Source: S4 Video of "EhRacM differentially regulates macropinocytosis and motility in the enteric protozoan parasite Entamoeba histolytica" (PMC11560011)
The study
The authors ask which Rho-family GTPases, known as actin regulators, take part in macropinocytosis (bulk uptake of surrounding fluid into large vesicles, macropinosomes) in this parasitic amoeba. They use gene silencing, tagged proteins and live imaging.

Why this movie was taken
To follow EhRacM and F-actin in the same living cell during fluid uptake. Trophozoites (strain HM-1:IMSS cl6) overexpress GFP-EhRacM (green), are stained with SiR-Actin for F-actin (magenta), and sit in medium containing RITC-dextran, a fluid marker (red), so the outside medium and vesicles holding swallowed fluid appear red. Spinning disk confocal, 60x oil objective. The labelled parts appear to play one after the other: A, dextran and SiR-Actin; B, GFP-EhRacM only. White arrowheads mark the macropinosome formation site the authors follow. Scale bar 5 µm. The printed clock reads 0 s in the first frame (A) and about 68 s in the last (B); it probably restarts for B. Frame interval not stated.

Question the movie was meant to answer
Where are F-actin and GFP-EhRacM at a macropinosome over time, and how does the timing of one relate to the other?

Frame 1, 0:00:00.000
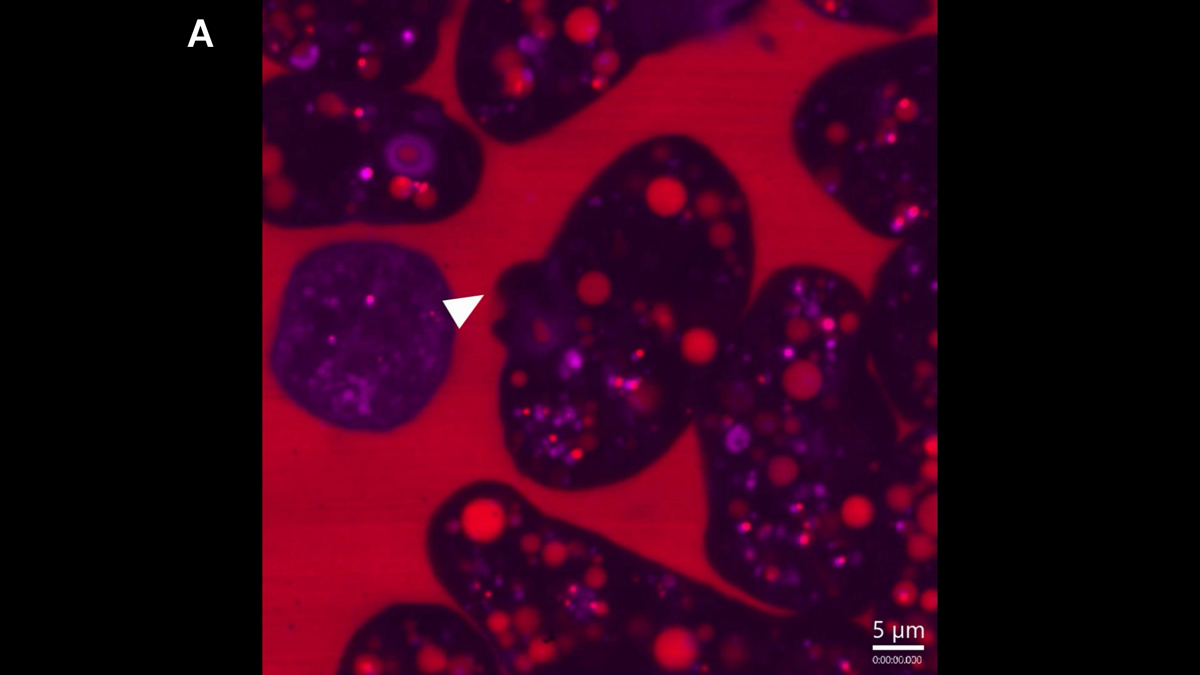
These Entamoeba trophozoites feed partly by macropinocytosis: actin polymerising under the plasma membrane pushes out ruffles that fold into a cup, the cup closes around medium, and the sealed macropinosome moves inward and matures. Rho-family GTPases usually act as the switches that tell actin where to assemble and when to let go. The experiment asks when EhRacM is present relative to F-actin at one such vesicle; this part shows only dextran and SiR-Actin, so EhRacM cannot yet be judged.

The cells are already drinking actively, since most hold many round, dextran-filled vesicles. Some small ones outshine the medium, probably because their contents have been concentrated as they matured. The followed cell is extending blunt lobes beside the arrowhead, with medium indenting the surface between them, as expected of a forming cup. Just inside, a faint F-actin haze surrounds a small, irregular dextran pocket, which could be a newly closed vesicle or a cup still open outside this optical plane. A neighbour has a thick SiR-Actin coat around one vesicle, whereas most large vesicles are bare, suggesting that actin coats are temporary. Scattered SiR-Actin spots may be actin patches or dye trapped in endosomes. The rounded cell with diffuse stain and almost no dextran vesicles is probably unhealthy.

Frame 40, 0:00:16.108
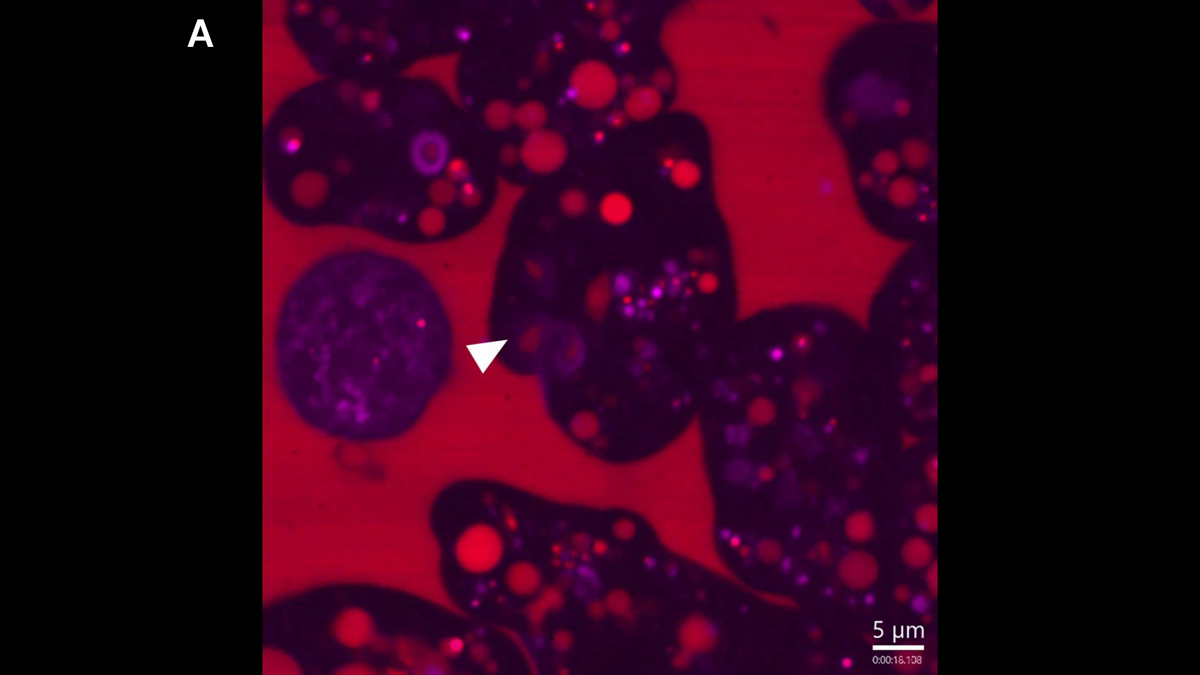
The followed cell completes a gulp: the two lobes beside the arrowhead converge around the medium, and by about 8 s the dextran pocket appears cut off from outside. Membrane fusion is not resolved, and an opening could lie outside this plane. The lobe then spreads against the cell body, and the cleft on its far side becomes a second pocket, still joined to the medium by a thin tail at about 14 s and separate by about 15 s, so one protrusion has apparently helped trap fluid twice.

The arrowed pocket closes with almost no SiR-Actin on its walls, then gains it steadily. F-actin rises first on the inner side, facing the older pocket, and surrounds the lumen as a haze by about 18 s, so the coat apparently starts building around closure and continues after it. SiR-Actin may still miss sparse or fast-turning filaments at the cup. F-actin also lines the cell edge running into the notch below the lobe, perhaps bracing that fold.

The deeper pocket never reconnects with the medium, favouring a closed vesicle, and its haze sharpens into a ring, thickest on the side facing the cell interior. The neighbour's coat persists throughout while tightening around a dimmer lumen, perhaps by contraction or a focus shift; coats can therefore last at least 18 s.

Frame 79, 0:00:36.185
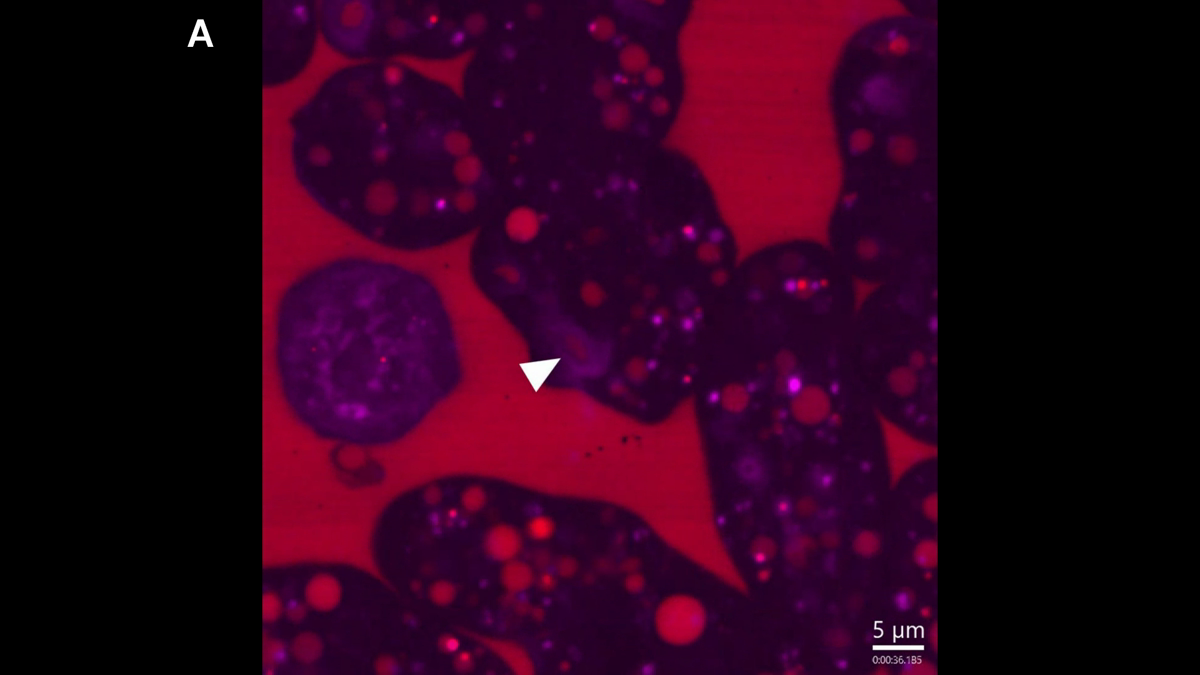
The older, deeper macropinosome slips out of its F-actin coat. From about 22 s its dextran bulges through the thin end of the ring, it stretches into a dumb-bell at 25 s, and by 26–28 s it lies outside as a bare vesicle that later rounds up. The actin does not travel with it: the crescent stays where the vesicle was and merges with the actin around the arrowed pocket. In human cells too, new macropinosomes squeeze through gaps in their actin coat and leave it behind (PMC8590015). Escape should free the vesicle from the cortex, perhaps pushed by the actin at its back.

The arrowed macropinosome keeps gaining F-actin after apparent closure, its haze growing steadily into a broad cuff that levels off at about 32–35 s. Part of that cuff is the inherited crescent, so not all of the thickening need be new assembly on this vesicle. Its lumen narrows toward a slit.

Nearby gulps follow a similar course. The second pocket gains a weak actin halo at 18–22 s, then its lumen disappears inside the halo by about 26 s, through squeezing or loss of focus. Beyond it the cell folds in another cleft, open at 28 s and sealed as a dextran pocket by about 33 s, which also gains a faint halo. The neighbour's coat closes to a solid patch by about 22 s and then fades, through disassembly or a focus shift.

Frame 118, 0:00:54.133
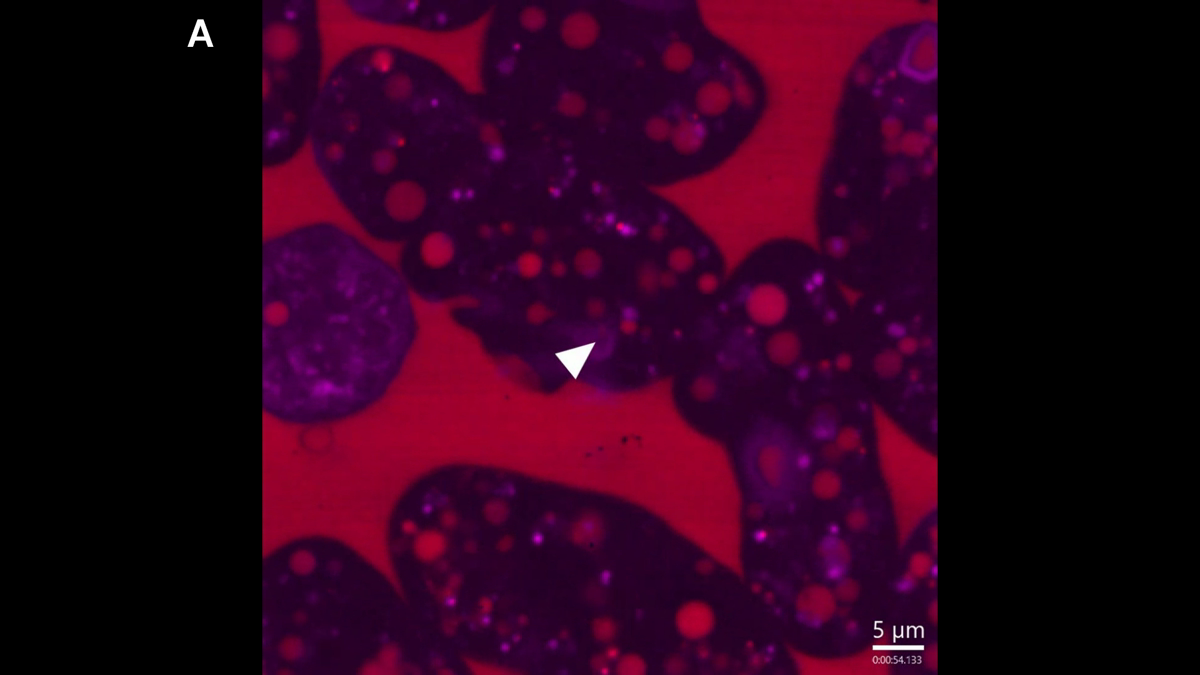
The arrowed macropinosome stays inside its F-actin cuff while its dextran lumen collapses from view. The cuff holds nearly constant until about 48 s, but the lumen's cross-section falls from about 3.7 µm² at 36 s to 1.5 µm² at 48.5 s, and it cannot be followed at 50–51 s. Actin may be squeezing the vesicle, or it may be leaving the focal plane. By 54 s the cuff has weakened to an arc, and a faint, small dextran spot appears at its inner margin, which could be the same vesicle starting to leave.

The latest pocket along this cortex ends in a similar way: its lumen fades by about 42 s and leaves only a faint actin haze.

The same stretch of cortex is preparing to drink again. From about 37 s an actin-rich patch grows just beyond the cell edge, overlapping the medium, probably a protrusion lying mostly above or below this plane. By 54 s the edge has advanced to meet it, while further along the cell has thrown out ragged lobes with a sharp cleft and a dim, partly covered dextran pocket.

Two neighbours also now show thick coats around dextran vesicles, one visible from about 47 s, so the coat is a recurring stage rather than a peculiarity of the followed vesicle.

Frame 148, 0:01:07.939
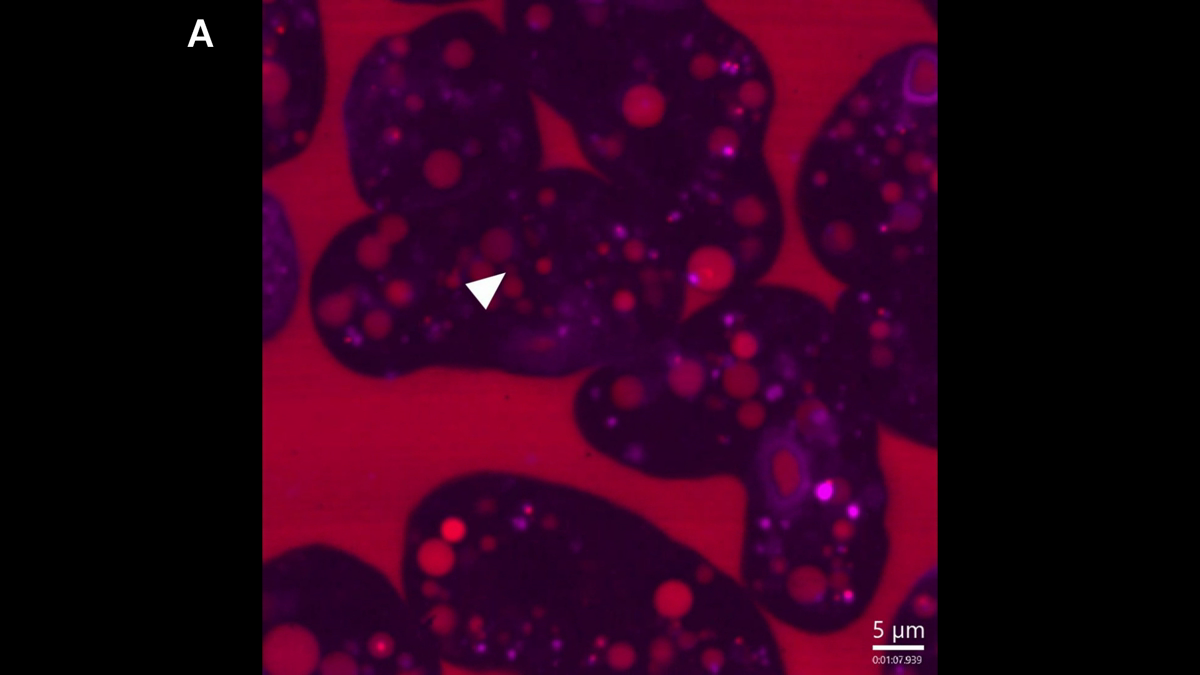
The followed macropinosome appears to leave its F-actin cuff behind and move inward. The small dextran lumen seen at the cuff's inner margin at 54 s lies at the top of a shrunken actin patch at 55.5 s and just beyond it by 57–58 s. The patch stays nearer the cortex and thins into haze, while actin around the lumen falls to near background by about 62 s. This repeats the older vesicle's escape at 22–28 s, so leaving through an opening in the coat, rather than dissolving it all round, may be usual here.

The lumen, now about 1 µm across, can be followed until it dims at 65–68 s, and goes from about 5 to 10 µm from the nearest cell edge between 54 and 64 s. The link to the earlier pocket crosses a gap of about 3 s at 50–53 s, so most of the swallowed fluid may be out of plane or in another fragment. If it is the same vesicle, actin stayed with it for roughly 45 s, near the minute or so reported for other Entamoeba macropinosomes (PMC13327543).

The cortex it left begins another round. The ragged lobes smooth over by 58–61 s, and a thin dextran pocket then appears beneath the margin, within a broad actin haze that becomes a cuff around a flattened lumen. It probably holds fluid trapped by those lobes, but the closure was not seen. Both neighbouring coats persist, so coat lifetimes vary.

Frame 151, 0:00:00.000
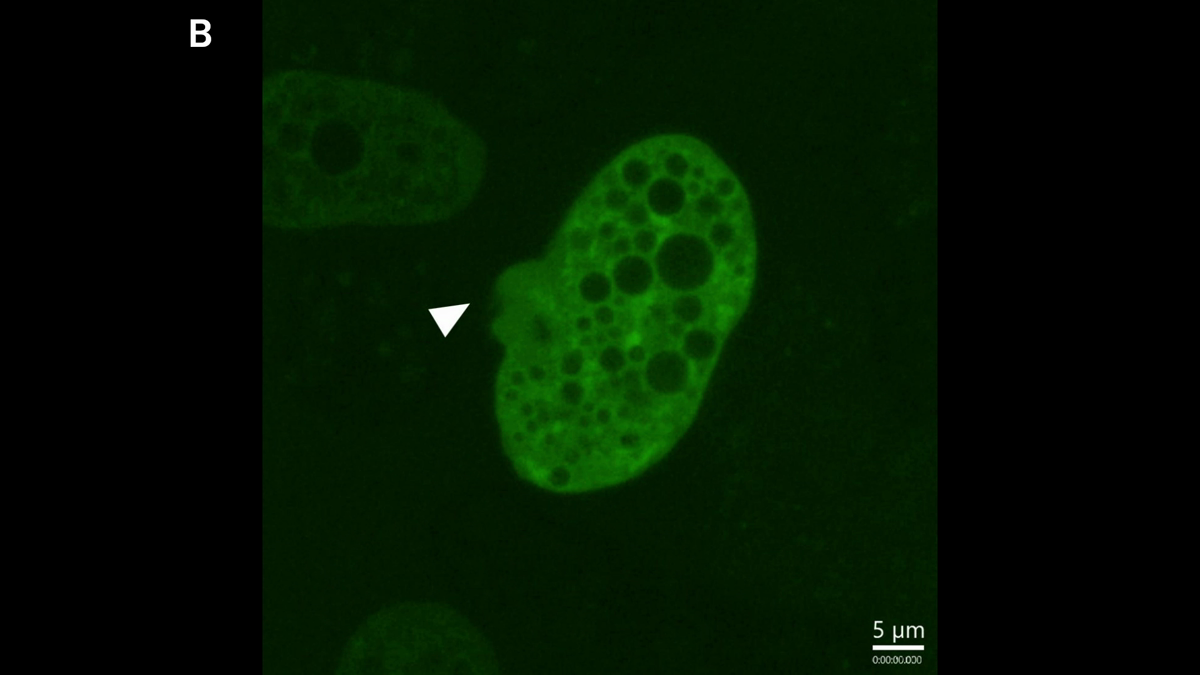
The same gulp appears to start again from 0 s, now with GFP-EhRacM: two blunt lobes flank the arrowhead, with a small irregular pocket just inside, matching the forming cup seen with dextran and SiR-Actin. The switch is therefore a replay, not a response of the cell.

At this stage most EhRacM fills the cytoplasm and is excluded from vesicle lumens. The lobes carry a smooth, rather weak signal, with no clear band along the cup or ring around the inner pocket. EhRacM is therefore not visibly concentrated at the cup at this moment, though a small active membrane pool could be hidden by the overexpressed cytosolic one. Rho GTPases elsewhere are commonly held soluble in the GDP state and recruited to membrane when activated. Brighter patches deeper inside and near parts of the periphery may be EhRacM on internal membranes or simply thicker cytoplasm between vesicles.

Neighbours are dim or not visible, so expression probably varies greatly between cells.

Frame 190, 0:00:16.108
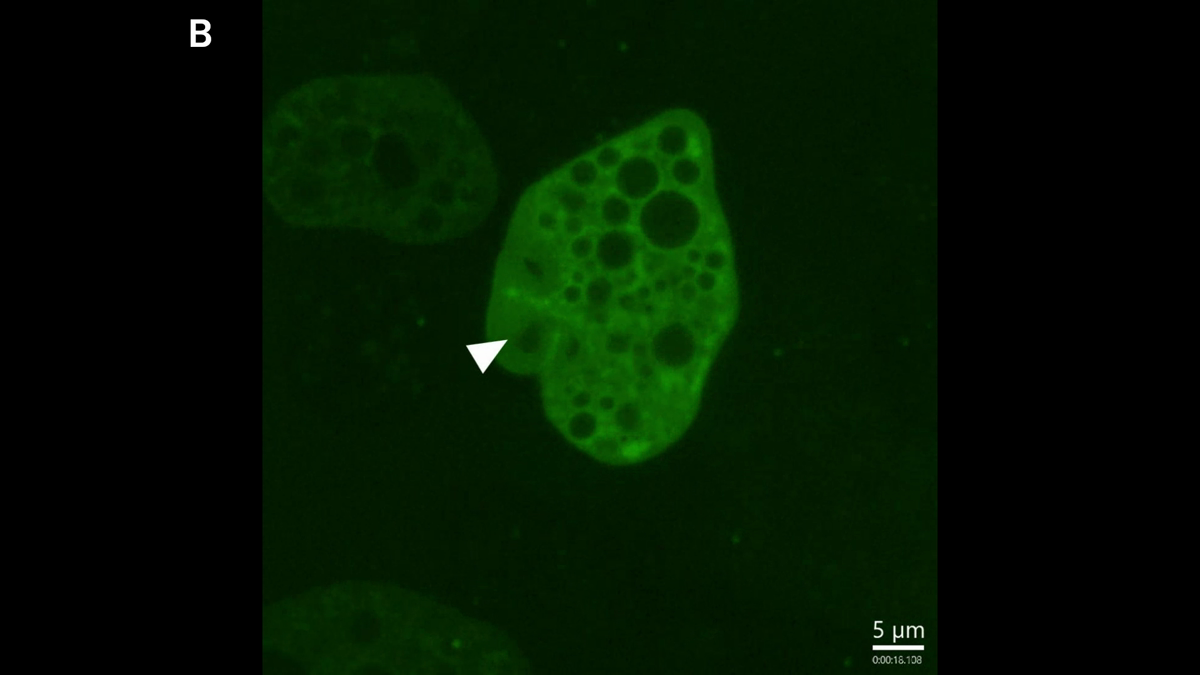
The replay confirms the same gulp. The lobes seal around the arrowed pocket by about 8 s, and the cleft beside them becomes a second pocket by about 15 s, so the two markers can be compared in time.

EhRacM shows no visible concentration on the cup during closure. The lobes keep a smooth, fairly weak signal, and the newly enclosed pocket is a dark lumen with no bright rim from 8 to 18 s. The deeper pocket also lacks a clear EhRacM ring while F-actin was sharpening around it, so the actin coat apparently starts without obvious EhRacM build-up, although a small active pool could be masked by the cytosolic signal.

EhRacM is brighter in strips between the pockets rather than on them. One separates the arrowed pocket from the deeper one from about 8 s and is a clear line by 11 s; another lies between the two new pockets and strengthens at 14–18 s. The first strip runs where SiR-Actin dips, between the actin haloes of its two pockets, and EhRacM falls off on both sides of it. The simplest reading is ordinary organelle-rich cytoplasm or internal membrane left between two actin meshworks that exclude it. Recruitment to membranes there cannot be ruled out.

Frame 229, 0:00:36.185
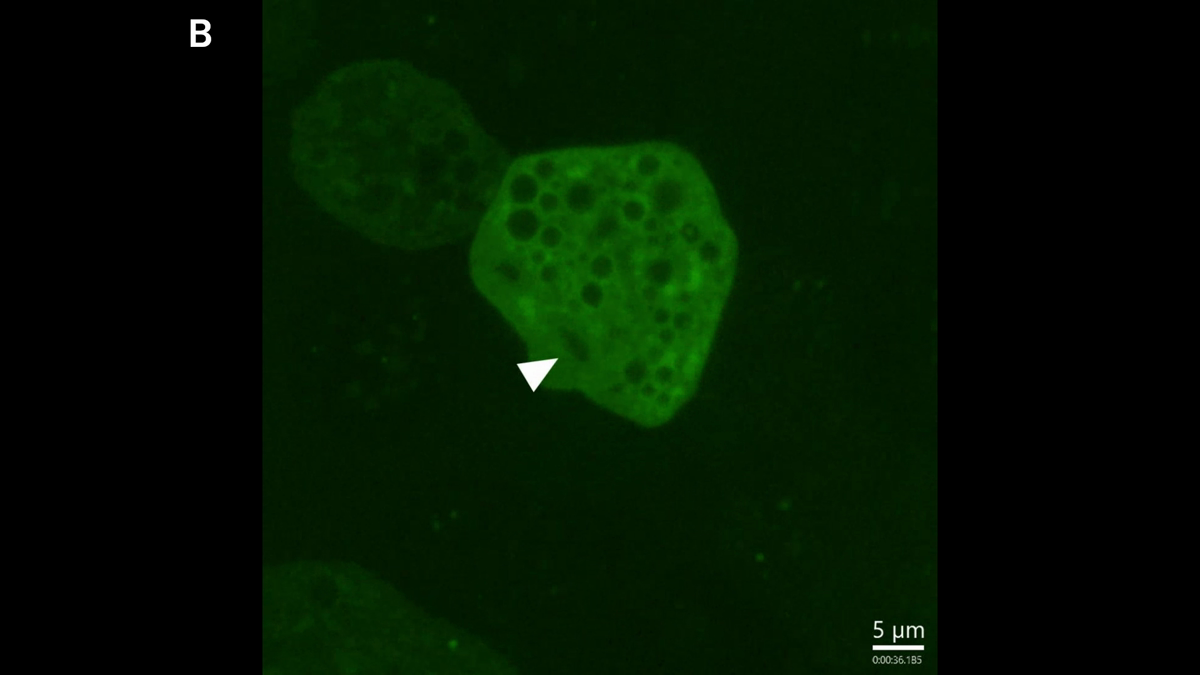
While the arrowed macropinosome builds its F-actin cuff, EhRacM does not gather there; it is slightly depleted. The same zone holds smooth EhRacM about 10% below the typical cytoplasm, around a lumen with no bright rim through 36 s. Dense actin probably keeps organelles, and some of the cytosolic protein, out. A small active EhRacM pool could still be masked, but the bulk protein does not follow the coat.

The deeper vesicle, which slipped out of its actin coat, is the cleanest test of what follows actin loss. It is sharply outlined and free of actin by about 28 s, first tapered toward the site it left and then round. EhRacM beside it is at most about 5% brighter than the nearby cytoplasm at 32–36 s, no more than around many other vesicles in this cell, so no ring is established in the first 10 s. The strip that separated it from the arrowed pocket fades as the vesicle leaves and actin fills the gap, supporting local cytoplasm or membrane rather than a macropinosome coat. The brighter patch between the two newer pockets persists near the cortex, while the second pocket itself becomes a smooth, slightly dim zone by about 26 s.

Further along, an open cleft at 26–29 s gives way to a dark pocket beneath a smooth margin by 33 s, another gulp, again without obvious EhRacM enrichment.

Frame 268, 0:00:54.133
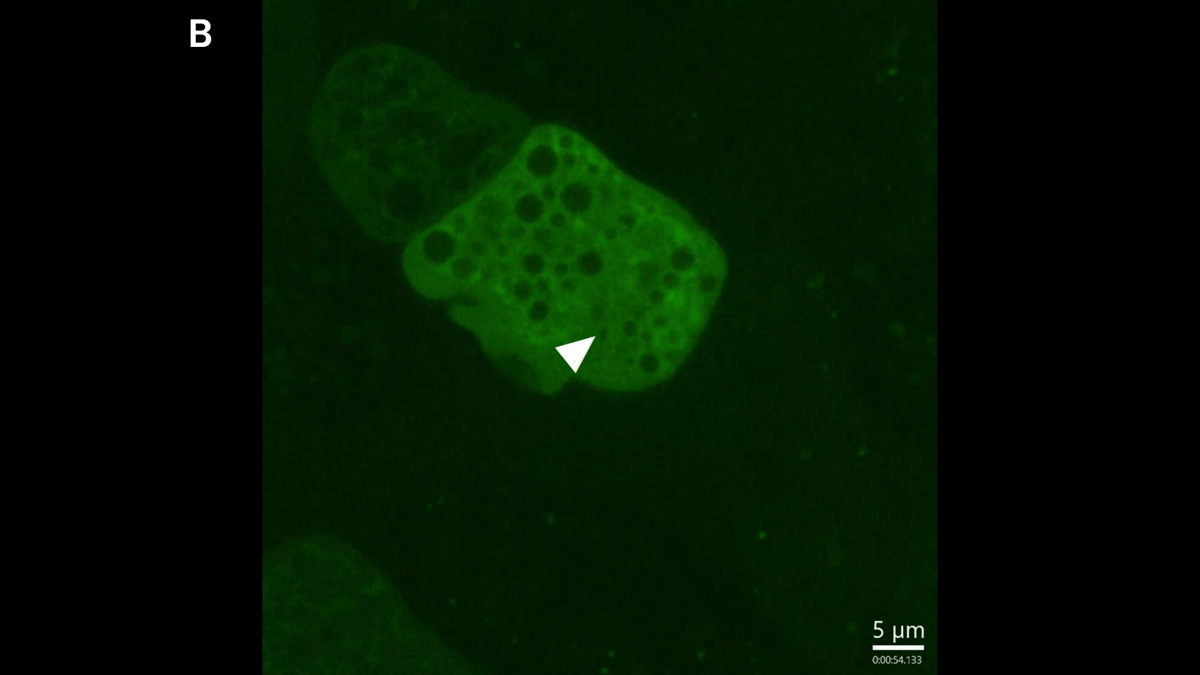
The arrowed macropinosome loses its visible lumen without gathering EhRacM. Its slit-like pocket bends by about 44 s, shrinks to a small spot by 48 s and is no longer distinct at 50–51 s, while the F-actin cuff was still present. Contraction inside the coat would fit, though the vesicle may simply have left focus. EhRacM in the cuff zone stays slightly below the cytoplasmic level. At 54 s, as F-actin weakens, a tiny dark lumen appears beside the arrowhead in smooth EhRacM, matching the faint dextran spot at the cuff's inner margin. If this is the same vesicle, early uncoating also brings no obvious EhRacM ring, although so small a lumen cannot exclude a faint one.

The pocket sealed at about 33 s also fades by about 42 s, leaving a smooth, vesicle-poor zone, and the brighter patch beside it gradually disperses.

The clearest EhRacM enrichment around any vesicle in this stretch is elsewhere: at 46–50 s a bright crescent curves along one side of a dextran-filled vesicle that has no actin coat, away from the gulping cortex. It could be EhRacM on or beside a mature macropinosome, or internal membrane pressed against it; it is one-sided and largely gone by 53 s.

The cortex then starts another round: a small spur at 47–50 s becomes a lobe with a sharp cleft by 54 s. EhRacM fills these protrusions without marking their edges, and the dimmest area is probably a thin sheet over medium.

